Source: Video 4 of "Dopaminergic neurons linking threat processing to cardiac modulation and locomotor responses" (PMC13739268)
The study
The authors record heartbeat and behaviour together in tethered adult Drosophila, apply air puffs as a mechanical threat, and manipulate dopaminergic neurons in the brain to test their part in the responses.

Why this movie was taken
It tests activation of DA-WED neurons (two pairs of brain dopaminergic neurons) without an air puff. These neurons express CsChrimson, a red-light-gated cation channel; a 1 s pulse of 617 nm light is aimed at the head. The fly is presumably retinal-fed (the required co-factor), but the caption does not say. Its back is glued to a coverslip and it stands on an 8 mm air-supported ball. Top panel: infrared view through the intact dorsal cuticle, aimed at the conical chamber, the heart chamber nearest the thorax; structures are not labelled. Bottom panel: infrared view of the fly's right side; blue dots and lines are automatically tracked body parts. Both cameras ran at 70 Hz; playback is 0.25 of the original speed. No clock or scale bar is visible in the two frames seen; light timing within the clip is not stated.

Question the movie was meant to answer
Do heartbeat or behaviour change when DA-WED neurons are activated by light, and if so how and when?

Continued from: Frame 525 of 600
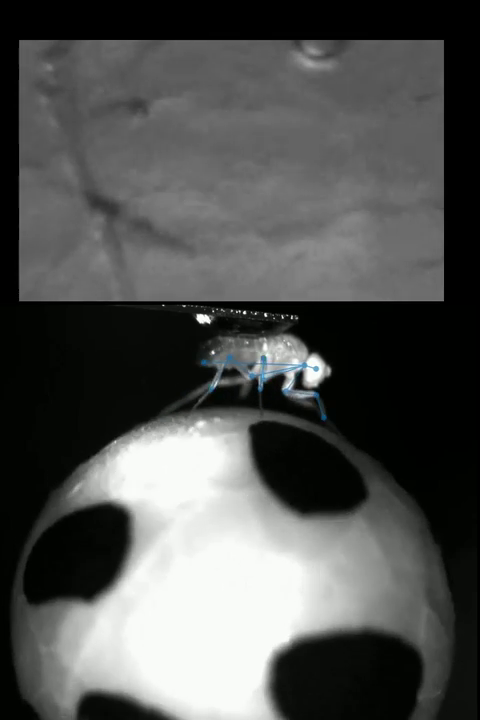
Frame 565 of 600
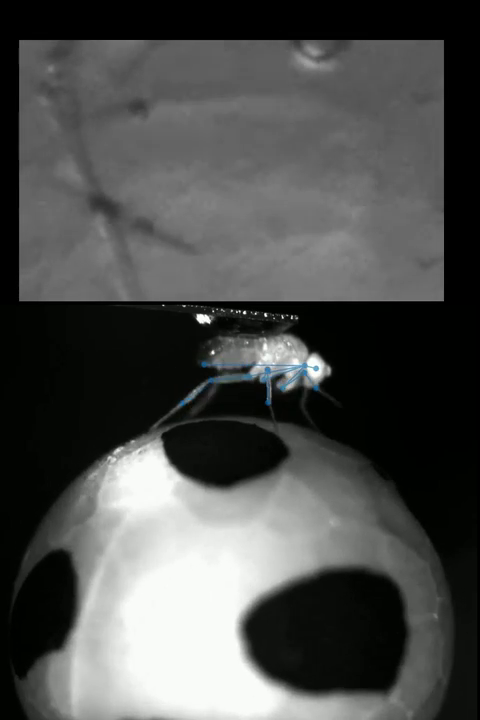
The fly is still walking about 1.6 s after the light ended (using 8 ms per frame), and it alternates its steering while pushing forward. The ball's near face swings tailward in the first 55 ms and almost stops, then its lower part jumps headward. After that the whole face moves tailward for 160 ms, which reads as left, briefly right, then left again. The pattern below the head climbs while that toward the tail sinks, so forward drive persists at about 20 degrees of ball roll. The right hind leg stretches back, swings forward within about 55 ms, and stretches back again by the end; one stride takes roughly 160 to 210 ms, plausible for slow fly walking. The net turn in this stretch is about 9 degrees left, small beside the turn to the right made during and just after the light. Steering that switches sides argues against a fixed turn command from DA-WED neurons, though a lingering dopamine-raised walking drive, or self-sustaining leg circuits, would fit.

The heart contracts three times, at intervals of about 15, 15 and 18 movie frames. It stays near 8 beats per second with no pause, still slower than the steady pre-light rhythm.

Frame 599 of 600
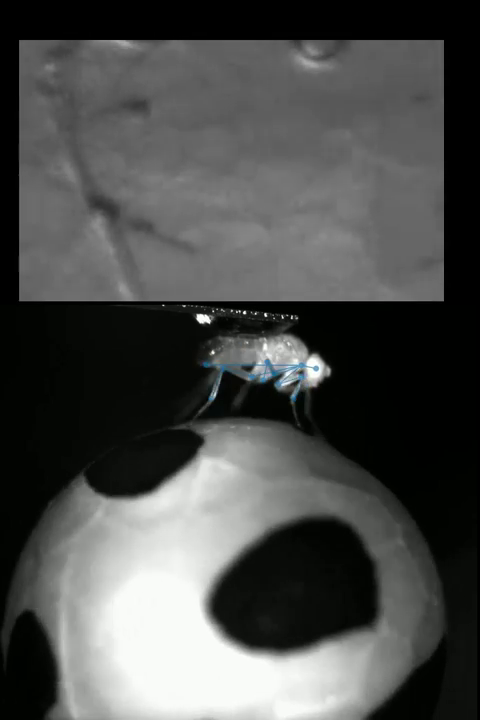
The fly is still walking at the end, about 1.9 s after the light (using 8 ms per frame), and it keeps varying its steering. The ball's near face barely moves for about 45 ms, swings tailward about 12 degrees in a left turn that slows, returns headward and dips over about 80 ms, then swings tailward again. The upper pattern moves tailward and the front climbs by about 20 degrees, so forward drive continues. The right hind leg swings forward early, stretches back until about 160 ms, swings forward within the next 50 to 60 ms, then begins another push.

DA-WED neurons may have triggered or raised walking drive, with leg circuits and perhaps lingering dopamine sustaining it. Without a light-only control, a visual or spontaneous trigger remains possible.

The heart contracts once more about 16 movie frames after its previous beat. The walls then shift inward slightly as the whole heart view dims, and patchy tissue like that before the light replaces the clear border. No further contraction appears in the last 18 frames or so, which only equals the longest interval since the light, so a pause is possible but not shown.

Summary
The fly heart is a muscular dorsal tube that pumps hemolymph, while brain circuits drive the legs through the nerve cord. DA-WED neurons carrying CsChrimson should fire under red light and presumably release dopamine that could influence both. Times assume about 8 ms per movie frame, which fits both the 1 s pulse lasting about 124 frames and the repeated side-camera images.

Before the light (0 to 1.9 s), the fly stood on its middle and hind legs and rubbed or stretched its forelegs, probably grooming, without turning the ball. The heart began in a dilated hold of at least 25 frames, beat unevenly, then settled to one contraction per 13 to 14 frames, roughly 9 per second. The light reached the fly at frame 242. Its forelegs parted within about 65 ms, the right one was planted by about 0.12 s and the ball rolled from about 0.2 s. The fly turned right by almost 90 degrees of ball rotation by the end of the pulse (frame 365). Walking continued to the end (4.8 s), with a further right turn and then forward drive with alternating turns. During the pulse the heart paused twice, and afterwards it beat about once per 16 frames, roughly 8 per second.

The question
Behaviour changes with the light: grooming stops, the forelegs land, and turning and stepping begin within about 0.2 s and persist for at least 1.9 s after light-off. The timing supports DA-WED activation promoting walking without an air puff, but one fly with no light-only control cannot exclude vision, heating or a spontaneous bout.

The heart changes too, but less decisively. Two intervals of about 25 and 24 frames, nearly twice the baseline, bracket otherwise ordinary beats in the light. The first began as the light came on, with extra dilation about 50 ms before it, so the light probably did not start it. The second, about 0.6 to 0.75 s into the pulse, could be a response. The mean interval then lengthens from about 13.6 frames late in the baseline to about 15.8 after the pulse. This fits cardiac slowing by DA-WED neurons, but the early baseline also held a pause and a mean near 16 frames. Pumping direction could not be resolved.

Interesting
1. Walking outlasts the light by at least 1.9 s. Dopamine may leave a lasting walking drive, or leg circuits may sustain themselves after any trigger. Persistence is clear; its cause is not. Vary pulse length, compare flies without CsChrimson or retinal, and block dopamine receptors.

2. The heart pauses in a widely dilated state, once at light onset and once late in the pulse, while the fly goes from grooming to walking. Inhibitory drive to the heart, abdominal posture, or a reversal of pumping could each do this. The pauses are clear, their link to the light is not. Align many trials to light onset, include light-only controls, and image several chambers with a muscle marker to read direction.

3. The first response is a right turn, and clear left turns appear only later. DA-WED neurons may raise walking drive while separate circuits choose direction; unequal activation, light angle or tethering could also bias it. I am fairly sure of the sequence, but unsure of its meaning. Test many flies, mirror the light position and activate one side.

